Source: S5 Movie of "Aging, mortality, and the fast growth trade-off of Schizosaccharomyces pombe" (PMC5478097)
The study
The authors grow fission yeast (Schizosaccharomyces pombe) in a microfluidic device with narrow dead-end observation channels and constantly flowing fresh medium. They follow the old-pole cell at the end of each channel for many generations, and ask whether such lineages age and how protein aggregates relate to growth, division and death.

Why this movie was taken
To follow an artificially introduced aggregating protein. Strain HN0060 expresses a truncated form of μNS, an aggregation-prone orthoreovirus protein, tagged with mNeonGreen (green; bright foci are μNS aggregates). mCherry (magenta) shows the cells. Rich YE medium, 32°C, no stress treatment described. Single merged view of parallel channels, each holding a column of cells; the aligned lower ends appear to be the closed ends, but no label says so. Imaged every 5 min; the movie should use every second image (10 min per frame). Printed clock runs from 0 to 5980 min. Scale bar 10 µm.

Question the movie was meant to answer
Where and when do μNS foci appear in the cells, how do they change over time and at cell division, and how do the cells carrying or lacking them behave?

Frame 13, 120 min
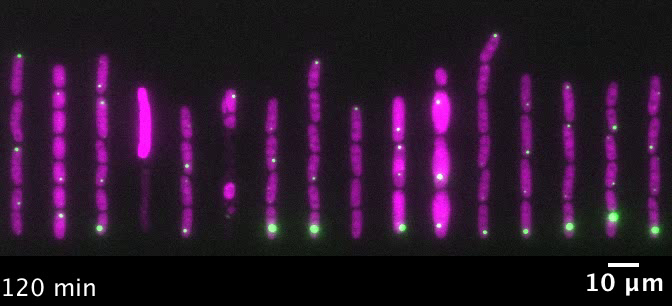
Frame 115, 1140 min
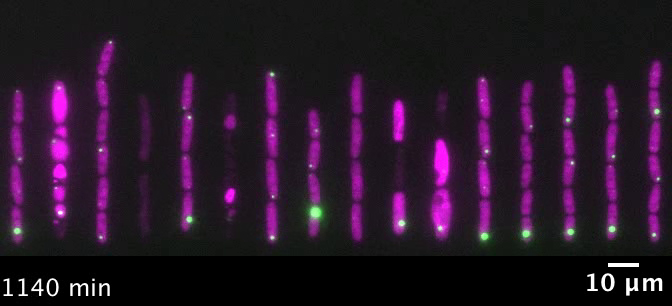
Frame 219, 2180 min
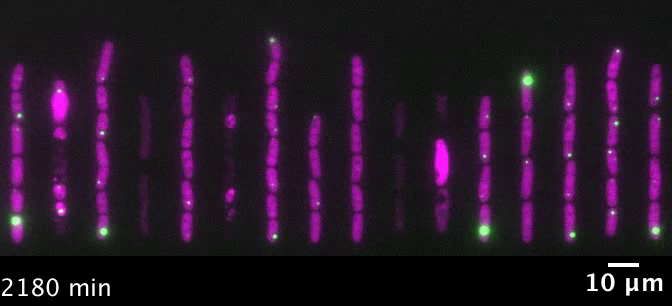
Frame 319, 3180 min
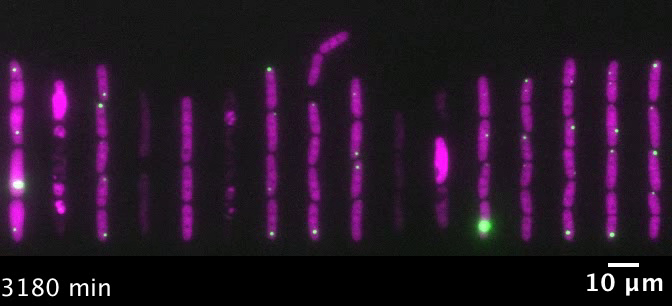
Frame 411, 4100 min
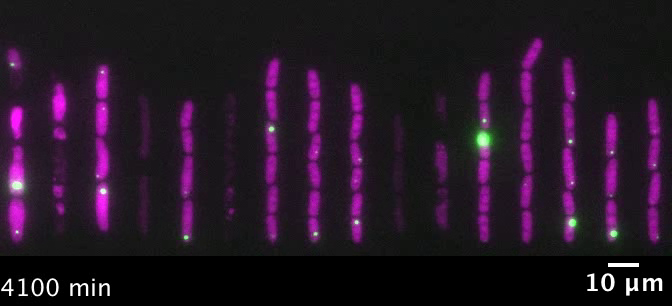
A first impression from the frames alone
A μNS aggregate stays at the old pole for many divisions, then leaves within a cycle or two, suggesting a switch in which pole grows. The frames show the twelfth lineage's aggregate staying near the closed-end pole through many divisions. It then lies inside the outer septum while the cell lengthens on its closed-end side, and it leaves in the outer daughter. Fission yeast is known to resume growth at the old end first after division. If that happened every cycle, a free particle at the pole should be left behind quickly. Long retention therefore implies either that the closed-end pole is mostly not growing, or that the aggregate is carried with the tip. I infer that the aggregate, or contact with the channel end, may suppress old-end growth, and that departure marks its return. That would link aggregate residence to cell polarity, which the background does not mention.

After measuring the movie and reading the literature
A nucleus slipping past frees the trapped clump
In fission yeast, a protein clump at the old cell end drifts inward as the cell grows and returns towards that end at most divisions, but in about one division in ten it does not return, the nucleus ends up on its other side, and the clump usually goes to the sister cell one division later.

What cannot be tested comes first. The movie has no wall mark, so growth at the old end cannot be measured; single nuclei are not resolved beside μNS aggregates; and the force on the aggregate is inferred.

The observation is real. In lineage 12 an aggregate stays near the closed end for about 31 cycles, is on the outer side of a newborn cell at frame 385, and leaves at frame 398. No-reset cycles followed by exit occur in 10 of 11 tracked lineages. The source paper states retention and exit in words and plots residence times.

A switch in pole growth is not supported. Within a cycle the aggregate drifts outward, then returns about 3 px (1 µm) in the 20-30 min before the septum appears, with the tip still. Nuclei separate over the same frames in the Hsp104-GFP movie (290 cycles). In 207 of 231 cycles the aggregate ends near the pole; in 24 it does not, and all 22 of those scored had it in the outer half next cycle, against 1 of 199 resets. The Hsp104 movie gives 22 of 25 against 5 of 369.

I then tested the nuclear side directly in the Hsp104 movie. Without reset, the nucleus lay outside the focus before in 20 of 23 and on the closed-end side after in 24 of 24; 19 of 22 paired cases changed side and none stayed outer. With reset it stayed outer in 154 of 173.

Evidence against: a simpler peak finder could not see the nucleus in most no-reset cases; under half of the resets were scorable, and 19 of 173 read the wrong side; nuclear side and next position are partly geometry; the Hsp104 result weakens with other cuts (24 of 32 at 0.22; 16 resets moving at 0.30); and three no-reset cases did not stay outside. No-reset cycles also measured about 2 px less elongation, unexplained. Cycles within a lineage are not independent.

Best reading: the nucleus is a barrier, and which side of it the aggregate ends on after mitosis decides whether it leaves. That the dividing nucleus pushes it is likely but untested. Aggregate signal does not predict the event (AUC 0.50).

The nearest paper, PMC4061010, already reports compartments beside the nucleus, rare crossing, and suggests anaphase displacement. New here are the return each cycle, its failure in 24 of 231 and 25 of 394 cycles, and the link to exit about one division later. One-minute imaging of a nuclear envelope marker with μNS would decide it.

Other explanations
A. Switch in which pole grows (about 5%). For: if the aggregate were fixed to the cell lattice, the old-pole gap takes a median 0.10 of elongation in 231 retention cycles and the new-pole gap 0.24 in 15 exit cycles; the old-pole slope is somewhat higher in the cycle before exit (0.17 against 0.09, P=0.056). Against: the aggregate moves back about 3 px in 20-30 min with the tip still, Hsp104 aggregates are reported to diffuse within one nucleus-pole compartment (PMC4061010), and the nucleus changes side in 19 of 22 S4 mitoses. Elongation is 1.90 (aggregate), 1.83 (exit) and 1.92 (clean) px per 10 min, P=0.82 aggregate against clean; total elongation says nothing about which end grew.
B. The aggregate suppresses old-end growth (about 3%). Against: generation time 121 against 122 min and elongation 5.35 against 5.39 µm in 211 retention and 98 clean cycles. Compensation at the other end is not excluded; one two-focus cycle was usable.
C. Anchoring to the tip cortex with release (about 5%). Against: drift and return each cycle, and the aggregate sits pixels off the tip.
D. Return to the pole by cytoplasmic flow or cytokinesis rather than nuclear pushing, with the nucleus only a barrier: not separated by these data at 10-min sampling.
E. Free diffusion (about 1%). Against: two-peaked positions in S5. S4 is less cleanly separated: 5 cycles in the 0.24-0.28 bin between modes.
F. Artefact (about 1%). Against: stable tip, both orientations, second reporter.

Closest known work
Nearest: PMC4061010 (Coelho 2014; opened). Same: Hsp104 aggregates stay in one of two compartments beside the nucleus, 3.2% move between them, and a small old-pole bias 'can be a consequence of the displacement of aggregates towards the old pole by the nucleus during anaphase'. Differs: its model assigns aggregates at random to the two new compartments at division; here a single old-pole aggregate kept the pole side in 207 of 231 (S5) and 369 of 394 (S4) scored cycles. Left as new: the measured drift and return each cycle, the no-reset rate, the change of nuclear side in S4, and its link to exit about one division later, including for a foreign protein.
PMC5478097 (source; opened): same retention and exit; no mechanism or position trace in the passages read.
PMC5332158 (opened by keyword): lifespan device; no aggregate positioning in the passages found.
PMC8015250, PMC7814194 (abstracts only): nuclear movement; no aggregates mentioned in the openings shown.

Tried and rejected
Automated nuclear peak finding beside the focus: failed in no-reset cycles (no peak in 23 of 25 before, 20 of 25 after), so glow subtraction was used instead, after seeing that failure. Cycles without reset: about 2 px less measured elongation (14.8 against 16.9, P=0.001) and 11.5 against 12 frames (P=0.03); this is against 'growth unaffected' in those cycles, or a septum and tip detection effect; unresolved. Predicting no-reset: signal AUC 0.50, birth position 0.52, pre-mitotic position 0.61; counts by signal quartile 7, 5, 4, 8 of 58. Two-focus test: one cycle, and neither end was static (slopes 0.26 and 0.36). Red channel for single S5 nuclei: spoiled by aggregate glow and chroma bleed. Calcofluor movie as wall mark: too short. Five S4 resets still moved to the outer half. A first tracking script crashed and was rerun.

